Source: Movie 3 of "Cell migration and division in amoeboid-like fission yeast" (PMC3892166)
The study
The authors work with the fission yeast Schizosaccharomyces pombe, normally a rod-shaped cell enclosed in a cell wall that withstands high internal turgor pressure. They ask what the wall contributes to cell shape, growth and division, mainly using a mutant (pck2 deletion) with defective wall synthesis.

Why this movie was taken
It is the wild-type comparison for the mutant work. Wild-type cells are treated with a low dose of a wall-digesting enzyme mix (Lallzyme, 0.1 g/ml according to the caption); the methods describe using it in citrate buffer with sorbitol as osmotic support, and filming at 30°C. Imaging is label-free DIC (grey relief image), so there are no fluorescent markers. Single panel, with one cell near the centre and parts of others at the edges. One image per minute; the clock printed sideways at upper left runs from 0 to 12 min (the caption gives 11 min in total). No scale bar is visible in the frames supplied.

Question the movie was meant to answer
What happens to a wild-type cell, in shape and position, while its wall is being enzymatically digested, and how quickly?

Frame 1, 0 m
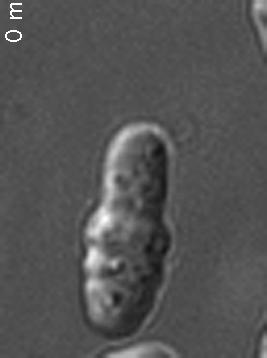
A fission yeast cell is a pressurised protoplast held in a rod by its wall, a network of β- and α-glucans coated with galactomannan. Turgor, typically around a megapascal in normal medium, pushes the plasma membrane against this shell. New wall is normally added at the tips and, during division, at the septum, so the cell elongates while keeping a nearly constant width. Here the enzyme mix cuts wall polymers while sorbitol lowers the osmotic drive for water entry, which should help a weakened cell avoid bursting. The experiment asks how the protoplast behaves as its casing fails: it could round up in place, bulge at weak spots or leave through a gap.

The cell is still elongated, so enough wall, or wall-imposed form, remains to prevent it becoming a sphere. It is not a normal rod, however: one half is a smooth, round-ended cylinder, while the other is broader, with bulges and notches along its flanks. Digestion has probably already begun unevenly, since clock zero need not be the moment of enzyme addition, though osmotic shrinkage or older division scars could contribute. A faint line beside the broader half may be wall separating from the membrane, but DIC edge halos look similar. The granular cytoplasm remains contained, with no sign of lysis.

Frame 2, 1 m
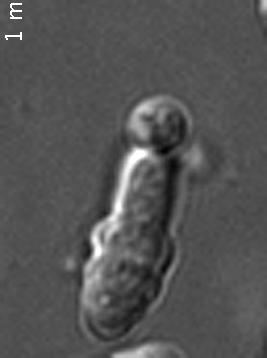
The protoplast has begun escaping from its wall through a local breach at the round end of the narrower half. A sphere with granular contents now sits outside that tip, joined to the rod at a tight neck. Once outside, the membrane has no scaffold, so tension pulls it into a sphere, while the part still inside stays rod-shaped. What pushes the cytoplasm out is not visible: residual turgor and recoil of the stretched wall are both possible. Turgor may be small here, because a similar Lallzyme protocol uses 1 M sorbitol, well above the roughly 0.4 M at which fission yeast protoplasts match intact-cell volume (PMC10274794). Growing tips are where wall is remodelled, so enzyme may breach them first, though one cell cannot show that.

The cytoplasm left behind has pulled away from the casing: a gap now separates it from the wall at the flank bulges and around the far end. This suggests volume is moving into the sphere rather than the cell simply swelling. It also shows that the bulges belong at least partly to the wall itself, which keeps its uneven outline when the protoplast withdraws. All this took under a minute, without obvious lysis.

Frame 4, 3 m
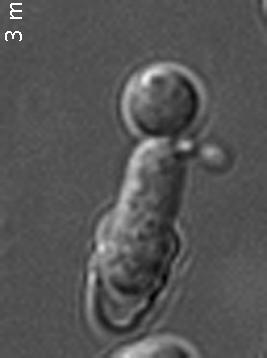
The protoplast keeps emptying through the tip breach, mostly in the first minute of this interval; by 3 min the transfer has nearly stalled. The outer sphere grows to roughly twice its earlier volume, then barely enlarges. Meanwhile the cytoplasm inside withdraws from the far end with a rounded rear edge, leaving an empty pocket. Gain outside and loss inside roughly match, which supports transfer over swelling by water uptake.

The vacated wall stays open as a shell, so digestion has opened a local exit while much of the casing can still support itself. The slowdown probably means that the pressure driving outflow has largely dissipated, although a narrow hole or bulky organelles could also impede flow. DIC cannot show which side holds the nucleus.

Beside the breach, a small projection changes shape and angle, ending as two small lobes. It could be a torn wall flap or a little extruded cytoplasm. The main sphere remains intact against the tip, but the frames do not resolve whether a cytoplasmic bridge persists.

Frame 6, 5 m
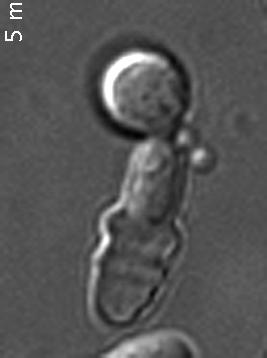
The protoplast's escape has restarted and sped up. At 4 min the cytoplasm still reaches almost as far back as before, but a broad, irregular column now emerges through the breach and carries the outer sphere clear of the tip. By 5 min the column has gone, the sphere rests against the tip again, the retained cytoplasm has withdrawn to the waist of the shell and the sphere's volume has grown by roughly half. This weakens my earlier idea that the driving pressure was spent: the stall was more likely resistance at the breach, perhaps relieved as digestion or strain widened it. Residual pressure and membrane tension drawing cytoplasm into the larger sphere could both drive the flow.

The remaining cytoplasm has also narrowed, leaving a gap along one flank, while the emptied wall keeps its outline. Faint crossbands there might be division scars or folds. Of the two lobes beside the breach, the inner one sits at the end of the flank wall and could be torn wall; the outer one is rounder, as a small membrane-bound fragment would be. The sphere remains intact; its stronger contrast may partly reflect a focus change.

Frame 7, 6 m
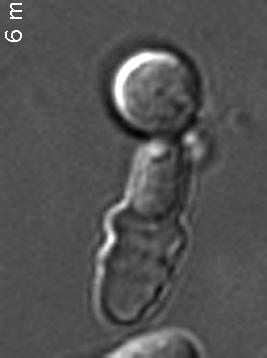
The protoplast's escape has nearly stalled again. The outer sphere stays about the same size, and the cytoplasm inside draws forward only slightly, so this minute contrasts with the rapid transfer just before it. Such stop-and-go movement fits a variable resistance at the breach better than a driving pressure that simply runs down. A compact, refractile body now sits just inside the opening, where a fainter rounded structure lay slightly farther back. It could be a vacuole or another organelle partly blocking the exit, or cytoplasm constricted at the neck; DIC cannot distinguish these.

The rear of the retained cytoplasm has rounded from a ragged edge into a smooth dome, as expected if membrane tension is relaxing its surface. The emptied shell keeps its contour, and the sphere's steady size argues against marked osmotic swelling. The two small lobes have moved closer together, so they remain mobile and are probably tethered near the breach. Cytoplasmic continuity through the neck is unresolved.

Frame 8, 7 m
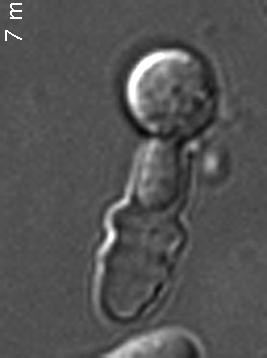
The protoplast resumes a slow exit, and whatever sat at the breach has cleared. The refractile body just inside the opening is gone. Cytoplasm there now looks more continuous, and new granular texture appears in the sphere beside the neck. The body may have been carried through, which would fit an organelle that briefly impeded flow, but it could also have deformed or left the focal plane. The sphere enlarges slightly while the retained cytoplasm shortens and narrows, so transfer still explains the change better than osmotic swelling, though both changes are small.

The sphere also shifts sideways across the tip while the shell stays put, so its attachment is flexible and the breach is probably a compliant rim.

The two lobes have separated: one drifts outward, while the other stays at the end of the flank wall like a curled lip. The remaining one is therefore probably torn wall, and the drifting one may be a detached fragment.

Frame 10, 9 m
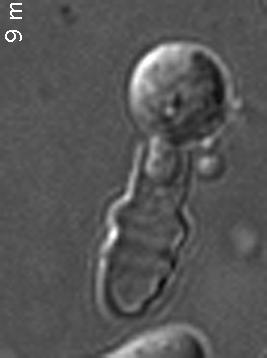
The protoplast is now leaving steadily, without the earlier stalls. Over two minutes the rear of the retained cytoplasm moves forward by similar steps, leaving a short, narrow finger just inside the breach. That finger no longer presses on either flank, and on one side the wall ends as a free edge clear of the neck. The casing is therefore unlikely to be squeezing it out. More probably, membrane tension creates higher pressure in the narrow finger than in the large sphere and draws it in, as an open exit would allow.

On the other side of the breach, a thin arc now runs from the torn lip up along the sphere's flank. It is probably the old end wall folded aside like a hinged lid, which would explain why the exit is wide.

The sphere looks larger, but a focus change prevents testing whether transfer alone explains it. A refractile granule shifts from near the neck to deeper inside, perhaps carried by inflow.

The empty shell keeps its contour, so local opening still precedes wholesale wall loss. The small rounded body beside the lip has not drifted away, so it may still be tethered rather than detached, as I suggested.

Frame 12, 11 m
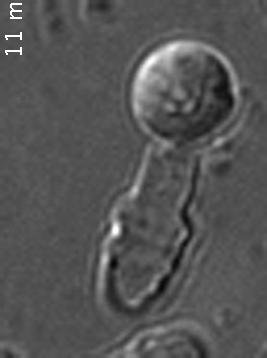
The protoplast has now essentially finished leaving its wall. The last finger of cytoplasm shrinks to a short remnant at the neck by 10 min and is no longer distinct a minute later, when the cell is a nearly perfect sphere resting against the open end of its empty shell. This is the shape expected of a membrane-bound body under tension without a scaffold. The sphere's granular contents rearrange, with no sign of lysis, so sorbitol has probably kept water entry tolerable. The finger held too little volume for its addition to test transfer against swelling.

The shell keeps its bulges and notches without the cell, confirming that wall material alone stores this form. The thin arc from the breach rim persists and now stands visibly off the sphere's flank, with a gap between them. That separation supports a folded-back end wall rather than the sphere's own edge.

The neighbouring cell shows a new inner contour, perhaps its protoplast retracting, though focus also changed.

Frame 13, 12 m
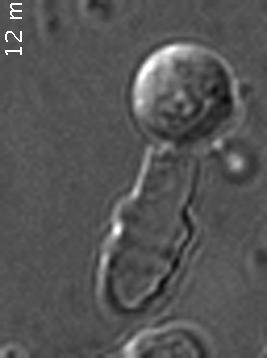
The freed protoplast has settled into a stable sphere, and its escape is complete. Its diameter hardly changes over this minute and it stays against the open end of its shell. With no visible swelling, shrinkage or lysis, water entry and loss must be close to balanced in the sorbitol, at least on this timescale. Its contents still rearrange: a curved boundary becomes clearer inside, perhaps the edge of a nucleus or large vacuole, though a shift in focus could also reveal it.

The arc beside the sphere now lies closer to its flank. This fits a flexible, folded-back piece of end wall, although a shallow membrane bleb could look similar. The small rounded body remains nearby; its reversed contrast probably reflects focus.

The empty shell still keeps its outline, with a crossband at its waist that may be an old division scar. In this cell, then, escape through a local end opening took about 11 minutes from clock zero, well before the wall dissolved.

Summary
A fission yeast protoplast under turgor is held in a rod by its wall, while membrane tension favours a sphere. At 0 min the cell was elongated but bulged and notched along its broader half. By 1 min the protoplast was squeezing through a local breach at the narrower end. Outside the wall it rounded up at once, while the rest stayed rod-shaped. Transfer was fast at first, nearly stalled by 3 min, surged between 4 and 5 min, paused near 6 min, then ran steadily. Only a finger remained inside at 9 min, and exit was essentially complete by 11 min. At 12 min the sphere was intact and steady, with sorbitol probably limiting water entry. The pauses suggest varying resistance at the breach. Residual pressure or wall recoil may have driven the first outflow, and membrane tension probably the last; the movie reports neither force. From about 8 min the old end wall seemed to lie folded aside like a lid. The emptied wall remained a recognisable shell, so local opening came well before wholesale wall loss.

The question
The wild-type cell leaves its wall through an opening at one end and changes from a rod to a sphere, rather than rounding up inside a dissolving casing. It ends just outside the open tip, beside its empty shell. Exit starts between 0 and 1 min, has moved most of the cell by 9 min and is complete by about 11 min.

The movie answers this clearly for this cell (1, 3, 5, 9, 11 and 12 min), but only partly for wild type generally. Only one exit is followed, and the neighbour shows at most possible retraction by 12 min. In other work with different wall enzymes, most cells appeared to be escaping their walls ten to twenty minutes after enzyme addition (PMC3240611). Enzyme addition need not coincide with clock zero, and no enzyme-free control is shown.

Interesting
1. Membrane may have to be removed. Rough outlines suggest the final sphere has between two-thirds and four-fifths of the original surface area, the range depending mainly on how much of the first outline was wall; volume may have fallen too, but by an uncertain amount. Some area must go simply because a sphere has the least surface for its volume, so excess may be internalised or folded. Eisosome furrows are estimated to hold only about 5% of the membrane (PMC9045820). Confidence is low to moderate, since DIC edges and assumed symmetry limit the estimate. Test with a plasma-membrane marker, an endocytosis mutant and 3D volumes.

2. The empty shell barely recoils. From 5 to 12 min its bulged part and far end shorten by only 2 to 3%, with no clear narrowing; since 0 min the loss is perhaps a tenth, but the early outline is less certain. A wall still stretched by turgor should shrink as soon as the cell leaves it, so tension may already have been lost in sorbitol, or recoil was over within the first minutes. Confidence is moderate for the later stability, low for the cause. Test by labelling the wall in 3D before sorbitol, in sorbitol and after exit.

3. The breach forms at the smooth narrow end, not at the bulges. That end may have thinner or more digestible growing wall. The location is clear, the cause a guess. Test by scoring exit sites in many cells with growth-tip and glucan markers.

